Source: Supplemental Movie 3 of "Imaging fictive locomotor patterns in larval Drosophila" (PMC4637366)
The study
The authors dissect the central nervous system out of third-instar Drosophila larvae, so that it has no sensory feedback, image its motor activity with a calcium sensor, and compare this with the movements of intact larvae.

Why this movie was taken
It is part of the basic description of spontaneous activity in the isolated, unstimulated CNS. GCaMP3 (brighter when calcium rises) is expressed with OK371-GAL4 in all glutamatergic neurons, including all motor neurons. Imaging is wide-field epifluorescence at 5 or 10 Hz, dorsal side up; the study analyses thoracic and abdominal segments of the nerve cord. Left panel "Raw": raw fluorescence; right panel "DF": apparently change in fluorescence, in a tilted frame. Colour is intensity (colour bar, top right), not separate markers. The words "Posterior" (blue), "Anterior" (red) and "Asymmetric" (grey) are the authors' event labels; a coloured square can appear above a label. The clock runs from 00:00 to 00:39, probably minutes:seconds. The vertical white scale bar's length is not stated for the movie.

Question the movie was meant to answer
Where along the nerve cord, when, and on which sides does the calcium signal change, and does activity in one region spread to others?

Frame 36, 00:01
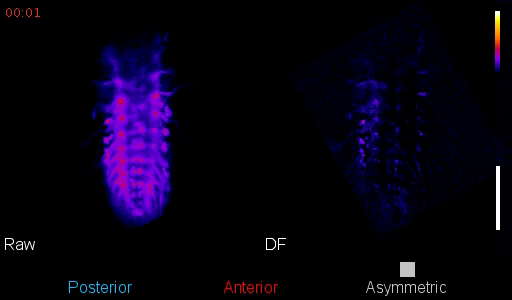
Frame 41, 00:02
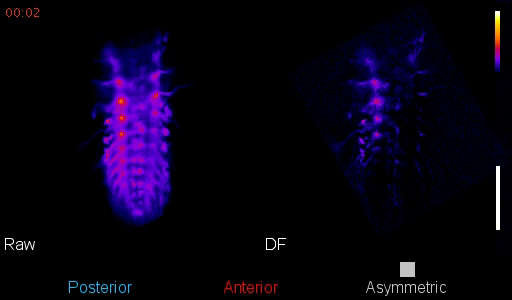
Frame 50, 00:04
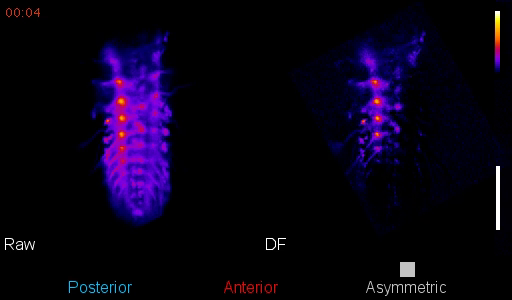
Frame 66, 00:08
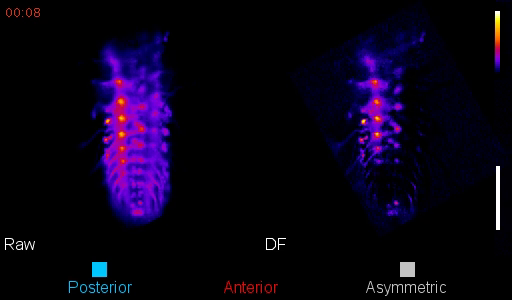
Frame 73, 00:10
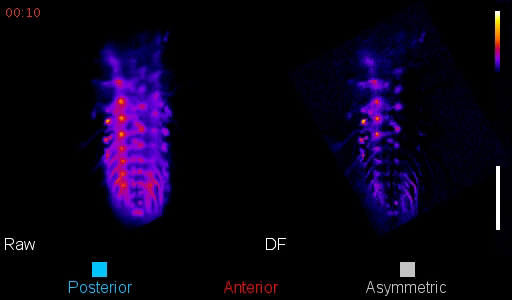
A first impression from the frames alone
One-sided and bilateral anterior events recruit different probable cell bodies. In the frames, the asymmetric event (about frames 45-85) brightens favoured-side lateral spots and spots just across the midline, whose processes curve back to the active side. The bilateral events (about 117-135 and 178-189) brighten another set at the midline, level with the foci, while the first set stays faint or only decays. Both bilateral events repeat this pattern, so it is unlikely to be chance. From established knowledge, some motor neurons have cell bodies across the midline from their muscles. My inference is that turning-like output uses motor neurons, or interneurons, that bilateral output leaves largely silent, rather than being half of the bilateral pattern. Focus and signal strength differ between events, and there is only one asymmetric event.

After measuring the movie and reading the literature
One-sided and two-sided bursts light different spots
In one isolated fly-larva nerve cord, four spots just across the midline brightened in its single one-sided burst, and four different midline spots brightened in both two-sided bursts; a second cord partly repeats the midline result only, and stronger drive in the one-sided burst could explain the across-midline spots.

When a fly larva turns, the front of its body contracts on one side. The isolated nerve cord makes similar one-sided bursts and also two-sided ones. The question is whether one is half of the other. For the midline spots in this movie it is not; for the across-midline spots the test is inconclusive.

What is seen: in the single one-sided event, 4 of 4 spots just right of the midline brighten by 25-46 units along with the left side. In two later two-sided bursts, 0 of 4 gain contrast over their surroundings. A separate midline row does the opposite: 4 of 4 rise 27-62 units in both two-sided bursts, while in the one-sided event 3 of 4 only follow background and one has a small excess. Scaling to the left focus of the same segment leaves this reversal. The two-sided bursts share one medial pattern (r=0.95), unlike the one-sided event (r about 0). Sideways drift is negligible.

What speaks against the reader's interpretation: the left side was driven harder in the one-sided event. When I took the moment when its left foci had risen only as far as in the two-sided bursts, the across-midline spots had risen just 3-15 units and the lateral spots 0.5-4. Weaker drive, plus remaining decay, could therefore explain much of their later silence. Threshold cannot explain the midline row, which is brighter when left drive is weaker.

Other cords: in Movie S2 three midline spots appear in one two-sided burst and in none of three clean one-sided events. But they stay dark in two forward-wave arrivals that light both sides, so two-sidedness alone is not enough. That burst is one event, which the authors label asymmetric. A search for a far-side row in three S2 one-sided events found none, while the same search found it here. In Movie S1 one midline spot lights in all five events measured, waves included.

Cause and identity are untested. Curved processes fit cells that cross the midline, such as RP motor neurons; the midline spots could be unpaired cells, unresolved pairs or crossing fibres. Medial BAR/RRAF cells in Movie S4 follow their own side, so they are weak candidates for the far-side set.

The source paper reports both event types but measures hemisegment regions, in every imaging figure showing this driver. The nearest later study, PMC9018013, also uses hemisegment regions. What is left as new is a spot-level difference in one cord, partly echoed in a second: a modest new case of pattern-linked recruitment.

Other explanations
1. Threshold or longer drive, for the across-midline and lateral sets. For: left foci rise 71-92 in A but 26-52 in B1 and 27-42 in B2; at matched drive in A these spots had risen only 3-15 (across-midline) or 0.5-3.9 (lateral). Against: in B1 all four across-midline spots fall short of even that; right foci rise 39-82 with no mirror set, though mirror cells may be out of focus. Probability 0.5. It does not explain the midline set, where the weaker event gives the larger signal.
2. Decay masking: spots still falling after A hide a small rise in B1. Likely contributes; B2 starts after flattening and shows small raw rises of 1.9-8.9. Probability 0.2 as a main factor in B1.
3. Blur, roll or focus. Sideways shift excluded, z not testable. Probability 0.1 for across-midline spots; 0.35 that midline spots are crossing neuropil or processes rather than cell bodies.
4. Bilateral burst is left plus right halves. Against for midline spots: in S2 left-only and right-only events both lack them. Rejected as a linear sum, on one S2 burst; coincidence or threshold remains possible.
5. aCC or LT cells. In S4 medial cells covary with same-side neuropil, so they do not obviously explain the far-side set; weak, different drivers and cord.

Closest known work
Nearest opened: PMC9018013 (passages). Same: anterior one-sided events (fictive headsweeps) in isolated cords. Differs: panneuronal, hemisegment regions; states it could not separate interneurons from motor neurons. Left as new: which individual spots accompany one-sided and two-sided bursts, in one cord.
PMC4637366 (source, opened): same events, hemisegment level only.
PMC10409504 (passages): A31c and A26f interneurons are synchronous between waves; pattern-linked cells, but GABAergic and tied to the forward cycle.
PMC4918770 (passages): whole-CNS imaging timed to forward and backward waves; no such comparison in the passages read.
PMC6572865 (search abstract only): feedback neurons active differently in forward or backward locomotion; the general principle.
PMC4446794, PMC4938655, PMC12088524, PMC5869015 (search openings only): turning networks, motor-program diversity, bending; nothing in those openings on these spots.

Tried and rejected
Sideways drift and repeated frames outside the title: excluded. Local-surround subtraction and scaling to the same-segment focus: effect remains. Mirror positions: no separate mirror set.
Went against the reading: matched-drive test; B2 ratio of 0.27 for one across-midline spot; net excess of 7.7 in A for the most posterior midline spot; S2 far-side row search, minimum contrast per row at best 0.8-1.3 in L1, L2, R2, where the same search gives 7.2 in Movie S3 event A (S2 positions were approximate); S2 midline spots near zero contrast (-1.0 to 3.5) in FW2 and FW3 while foci rose 17-57; in S1 the midline spot appears in 2 of 2 forward events too.
Limits of S2: the two-sided burst is a single event, the left side was already active, and the authors' label there is Asymmetric; calling it two-sided is my reading of checks. R1 in S2 overlaps its decay and was excluded. At the start of event A the anterior right foci also rose 24-26 (midline 7-9). Automated label reading failed in the main movie.

